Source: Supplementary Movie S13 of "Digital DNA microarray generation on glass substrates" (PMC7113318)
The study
The authors make DNA microarrays on glass microscope slides by solid-phase PCR in small sealed cavities, each loaded with one or no template strand, so spot positions are random. They test whether such arrays can be used in label-free binding assays.

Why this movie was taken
It records a SCORE (single colour reflectometry) experiment; there are no cells and no fluorescent readout. The array was made with two thrombin-binding DNA aptamers, made single-stranded and blocked with BSA. Thrombin (300 s), anti-thrombin antibody (300 s) and secondary antibody (300 s) are flowed over it in turn, each followed by a buffer wash (600, 200 and 200 s). Left: image of the array surface in false colour; brighter means more binding signal. Right: signal against time, without numbers on the axes. Red, grey and green arrows mark two DNA spots and one background spot; the curves use the same colours, but the text does not say which colour is which. No clock or scale bar; the part of the sequence shown is not stated.

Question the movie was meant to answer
Does the binding signal change during the injections and washes, where on the array, and how do the marked positions compare?

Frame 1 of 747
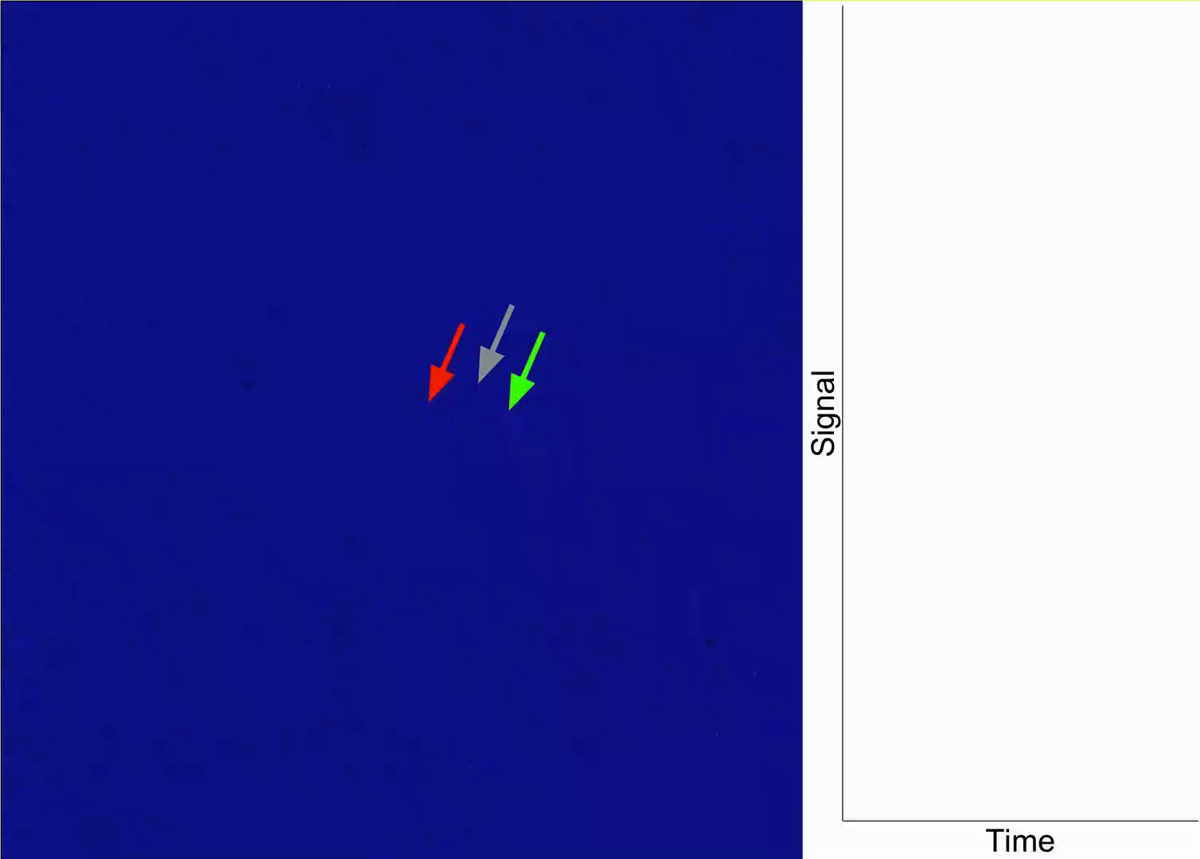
The surface is a glass-bound DNA array waiting for protein, and no binding is detectable yet. Each spot is a patch of DNA copied by solid-phase PCR from a template that landed in a cavity by chance. Made single-stranded, the thrombin-binding aptamers can fold; in other work such sequences form G-quadruplexes that grip thrombin's positively charged exosites. BSA covers the remaining surface to limit non-specific adsorption.

Reflectometry needs no label: protein accumulating on the glass thickens the optical layer and changes the reflected light. The sequence tests a stack, in which aptamer captures thrombin, anti-thrombin antibody binds the thrombin, and secondary antibody binds the first antibody. Thrombin is about 37 kDa and an IgG about 150 kDa, so the antibody steps could add more signal per captured thrombin. The washes test which complexes stay bound, and the marked background position controls for adsorption and refractive-index shifts of the buffer.

At present the field is almost uniformly at low signal, the two marked DNA spots do not stand out from the background spot between them, and no curves have been drawn. The immobilised DNA is probably hidden because the signal is referenced to this starting state. The faint mottling has no spot pattern and is not evidence of binding.

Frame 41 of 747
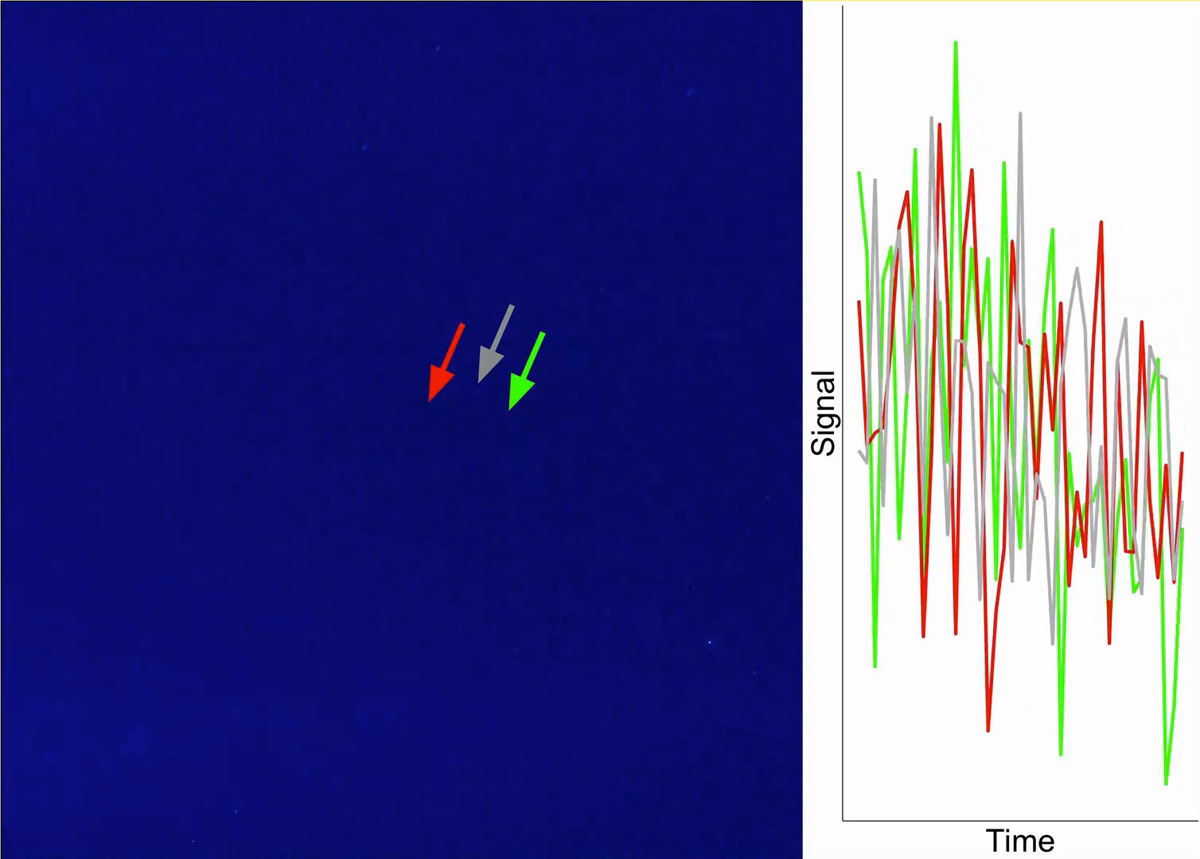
The array is still at baseline: neither DNA spot has captured detectable protein, so thrombin has probably not reached the surface and buffer is likely still flowing. The three curves, now drawn, cross repeatedly and none separates from the others. Their swings look large only because the unnumbered signal axis fits the data range; they are most likely measurement noise.

Beneath that noise all three positions drift slightly downward, and the whole field darkens a little. Aptamer binding should raise the signal at DNA spots above the background, so a shared decline argues against it. Slow change in lamp output, temperature or buffer refractive index is more likely; gradual loss of loosely held BSA is possible but cannot be told apart here. This stretch gives the reference against which a real binding step must stand out.

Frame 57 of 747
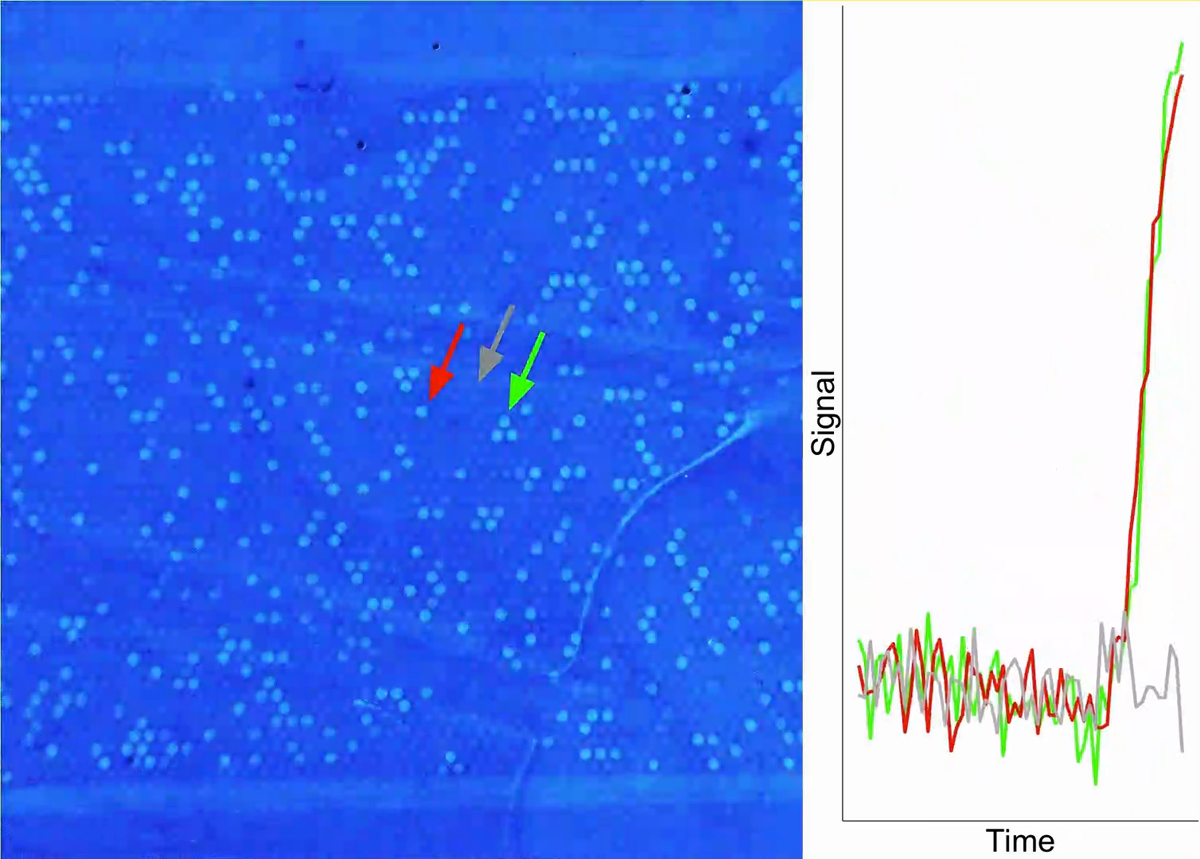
The DNA spots are now capturing protein, most likely thrombin, since this is the first binding step after baseline. Scattered round spots emerge, first faintly along one lower side of the array and soon across it, so the protein probably reached that side first. They occupy an irregular subset of a regular lattice, as expected if only cavities that received a template made DNA.

Two marked positions climb steeply and almost together, while the middle one stays within baseline noise, which identifies it as the background spot. The similar rises suggest comparable capture, perhaps limited by thrombin delivery, but do not show which aptamer each spot carries. The rise is only beginning to slow, so binding has not clearly saturated.

The surface between spots also brightens, although the background curve does not rise. This probably reflects a bulk refractive-index shift or some adsorption, with the curves background-corrected; image rescaling could also contribute.

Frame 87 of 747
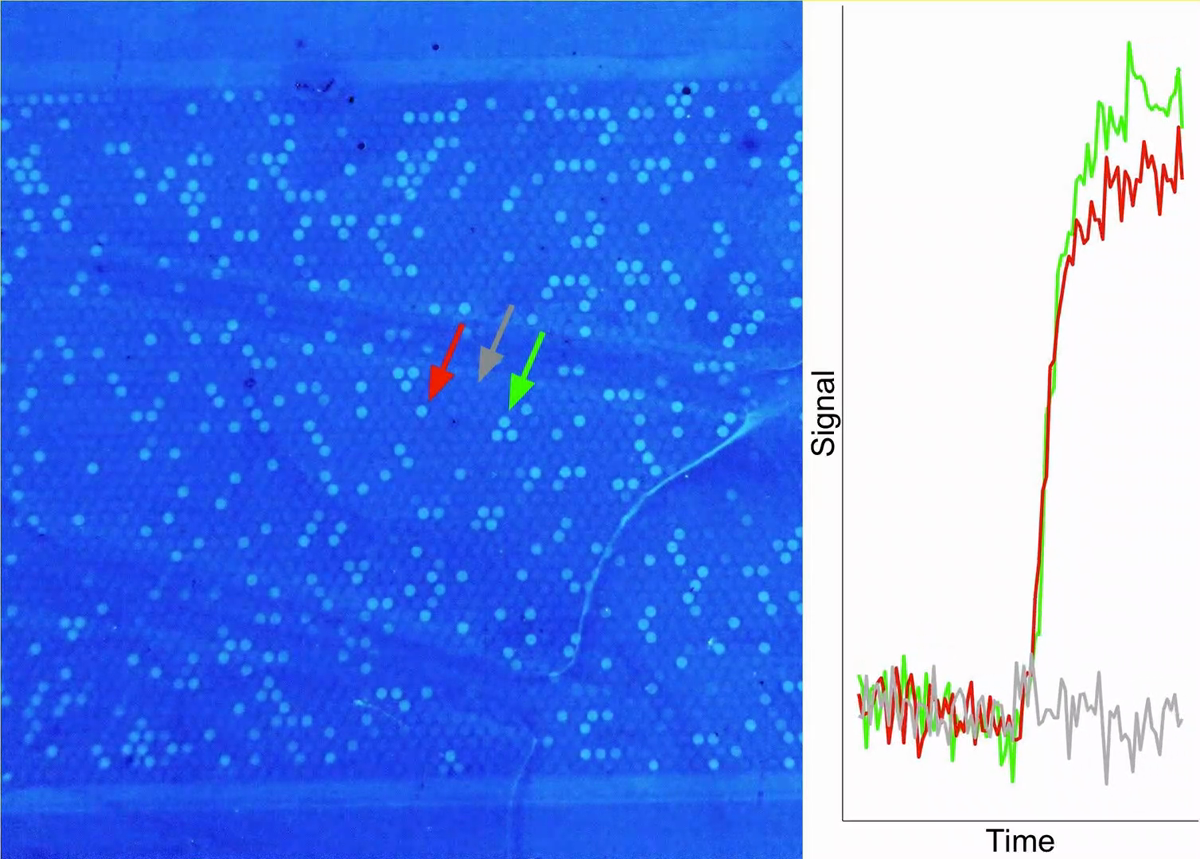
The aptamer spots are approaching a balance between thrombin capture and release, or running out of accessible binding sites. Both marked DNA spots leave their steep climb and bend into near-plateaus, while the array's spots stand out more clearly in the same irregular pattern. The background position stays within its baseline noise, so the retained signal belongs to the DNA.

The two spots now differ: the one in a small cluster of DNA spots settles roughly a tenth higher than the more isolated one, which may still be creeping upward. This gap persists beyond the point-to-point noise. Because they rose together before separating, thrombin delivery probably limited the early phase, with binding capacity or affinity mattering later. Different amounts of DNA per spot or different aptamers could explain the gap; these curves cannot separate them.

Neither spot shows a sustained fall. Thrombin is probably still flowing, although a wash with very slow dissociation could look similar.

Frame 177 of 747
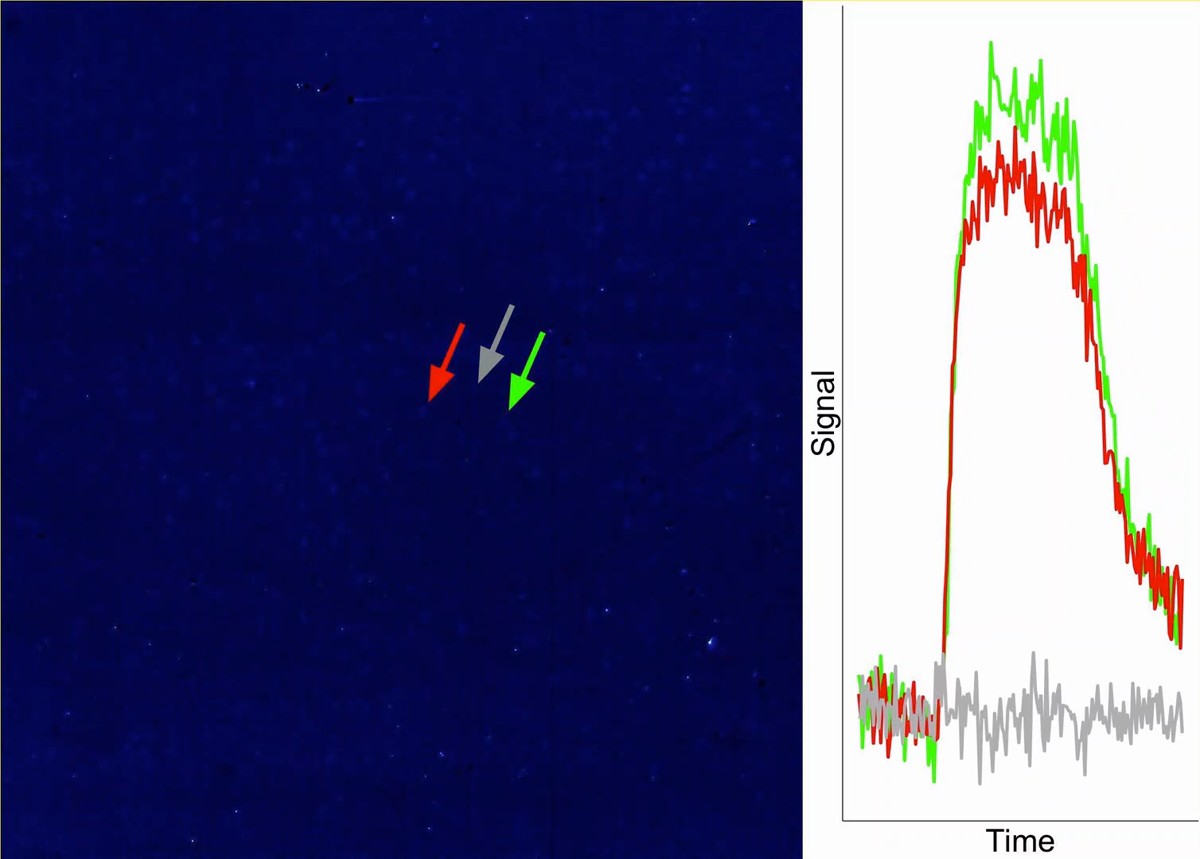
The aptamer spots are now losing most of their captured protein, probably because buffer is replacing thrombin, and they separate into two kinds as they empty. A large minority, mixed among the rest, had captured only about a fifth less thrombin, yet they fade faster and merge with their surroundings. The others, including both marked spots, keep a faint residue. Two aptamers with different off-rates would explain this: in other work, two DNA aptamers for different thrombin exosites differ in affinity (PMC3231252), although those used here are not named. Unequal DNA density, and so unequal rebinding, is a rival.

Both marked DNA spots sag slightly from their peak, fall steeply, then slow to a tail at roughly a sixth of the peak. The early sag suggests that thrombin concentration dropped gradually as the wash arrived. The gap between them closes as they empty, so the higher spot shows no clear sign of holding thrombin more tightly.

The surface between spots also darkens, past its starting level, while the background curve stays flat. This favours a reversible bulk refractive-index shift plus slow drift, with background-corrected curves, over lasting adsorption.

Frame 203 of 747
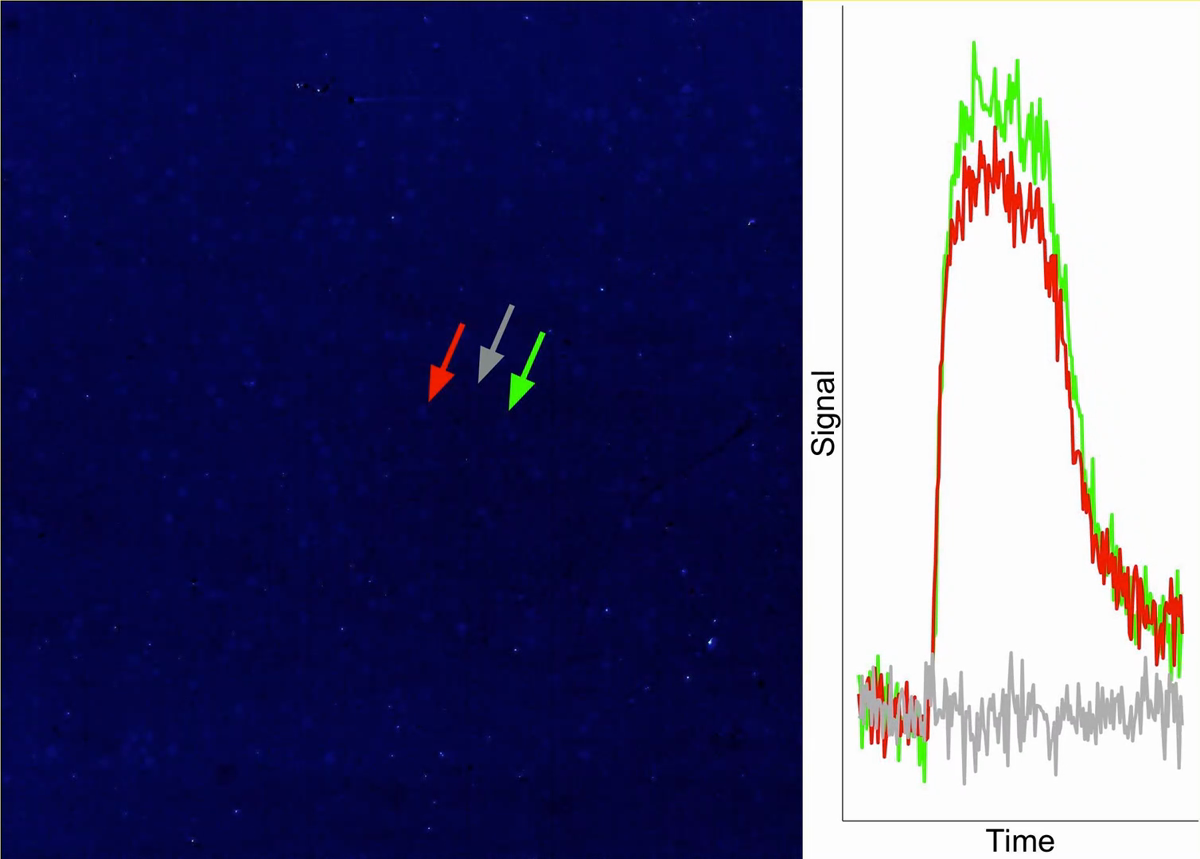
The aptamer spots have shed most of their easily released thrombin, and only one kind of spot still holds a small fraction. Both marked DNA curves lose only a little more signal, then flatten at roughly a sixth of their peak, still above the background position. A faint pattern persists on the array, but only at some of the spots that had captured thrombin; the faster-emptying ones are now no brighter than the surface around them. Protein for the antibody to find is therefore probably confined to the retaining spots, though a lasting change in their DNA layer is not excluded.

Within the marked spots, the steep loss followed by near-levelling fits a mixed population: weakly held thrombin leaves first, while tighter complexes or rebinding within the dense DNA keep the rest. The two now overlap within noise, so their different peaks have not become different retention.

The last points hint at an upturn, but it is no larger than the scatter and does not show antibody binding. If the earlier rise and plateau span the 300 s injection, the 600 s wash should still be running.

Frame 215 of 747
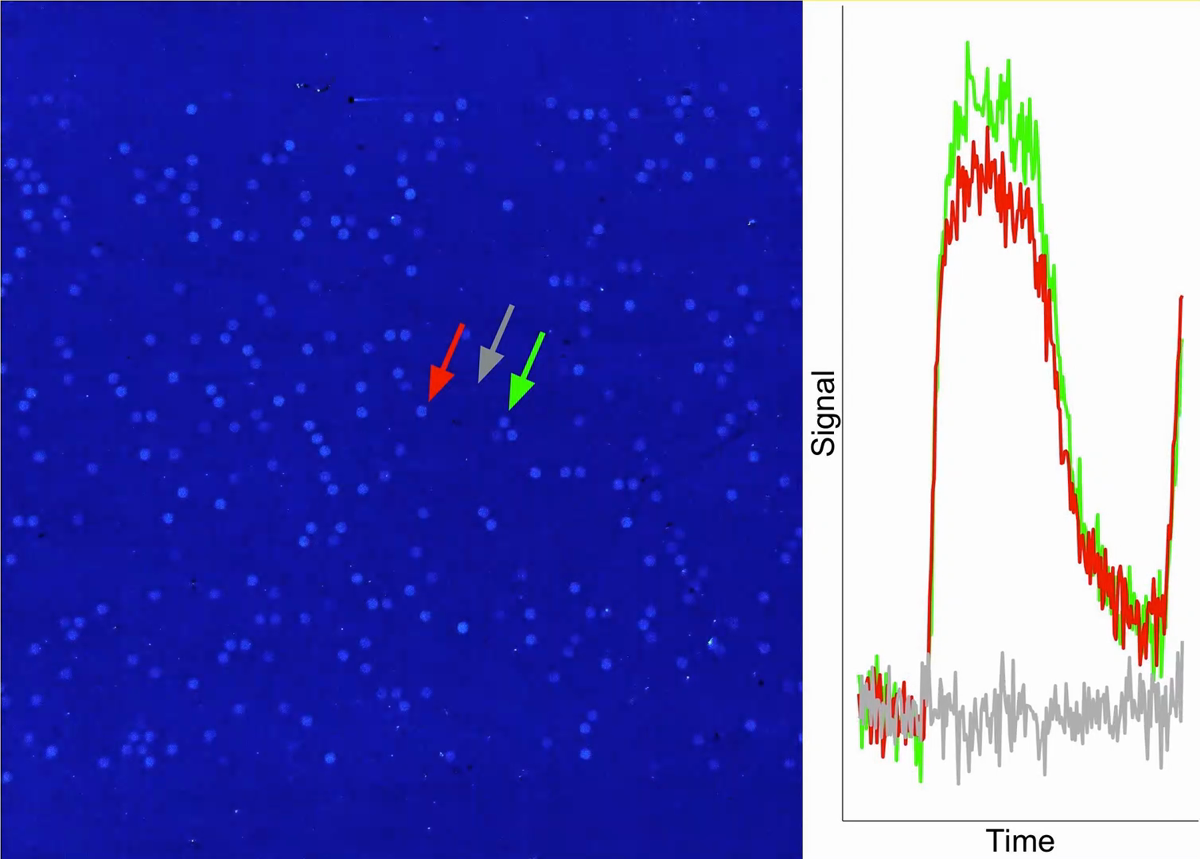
The DNA spots that kept thrombin are loading protein again, most likely anti-thrombin antibody docking onto the thrombin that survived the wash. Both marked DNA spots turn sharply upward, well beyond the earlier scatter, and recover to well over half their first peak without slowing. Only part of the first spot pattern returns: the spots that had emptied fully stay as dark as the glass around them, although they captured thrombin well before. They act as a built-in control, because they carry DNA but gain no detectable antibody, so this antibody probably needs thrombin rather than sticking to DNA in general.

The little thrombin left can support this gain because each IgG has about four times its mass, and several antibodies may bind one thrombin if they are polyclonal.

The more isolated spot now runs slightly ahead, although it captured less at first; the lead is small. The background position stays near baseline and the glass between spots brightens again, resembling the earlier bulk shift.

My estimate that the wash should still be running now looks wrong, unless the displayed time is uneven.

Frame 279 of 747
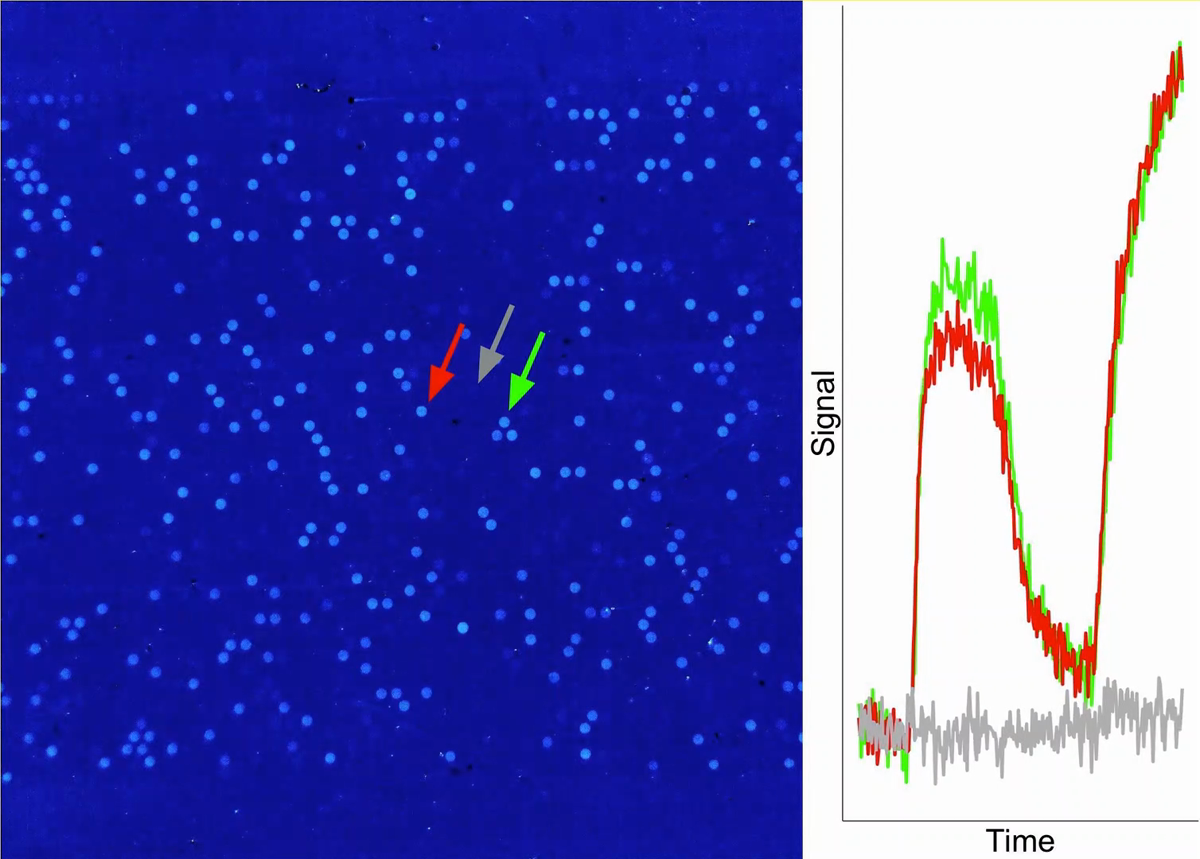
The thrombin-retaining DNA spots keep loading what is most likely anti-thrombin antibody, and binding is slowing without saturating. Both marked DNA spots rise steeply, then bend into a slower climb that reaches about one and a half times the highest thrombin peak. Filling of the easiest epitopes, followed by slower binding at crowded ones, could explain the bend.

The array is now sharply divided. About 275 of the roughly 470 spots that first captured thrombin load antibody strongly, while about 180, scattered among them, gain under a tenth as much. A split this clean fits the two aptamers, one of which releases thrombin completely; both marked spots belong to the retaining kind.

The gain at the marked spots is roughly nine times the signal left after the wash, more than one antibody per thrombin would predict from a fourfold mass ratio. Several antibodies per thrombin, as with polyclonal serum, could make up the difference; general sticking to DNA is unlikely, since the emptied DNA spots stay nearly bare.

The two marked spots now overlap. The background position shifts up only slightly, so non-specific adsorption is minor. The surface between spots brightens, then darkens again while the DNA spots still climb; antibody solution may be starting to clear, with no dissociation visible.

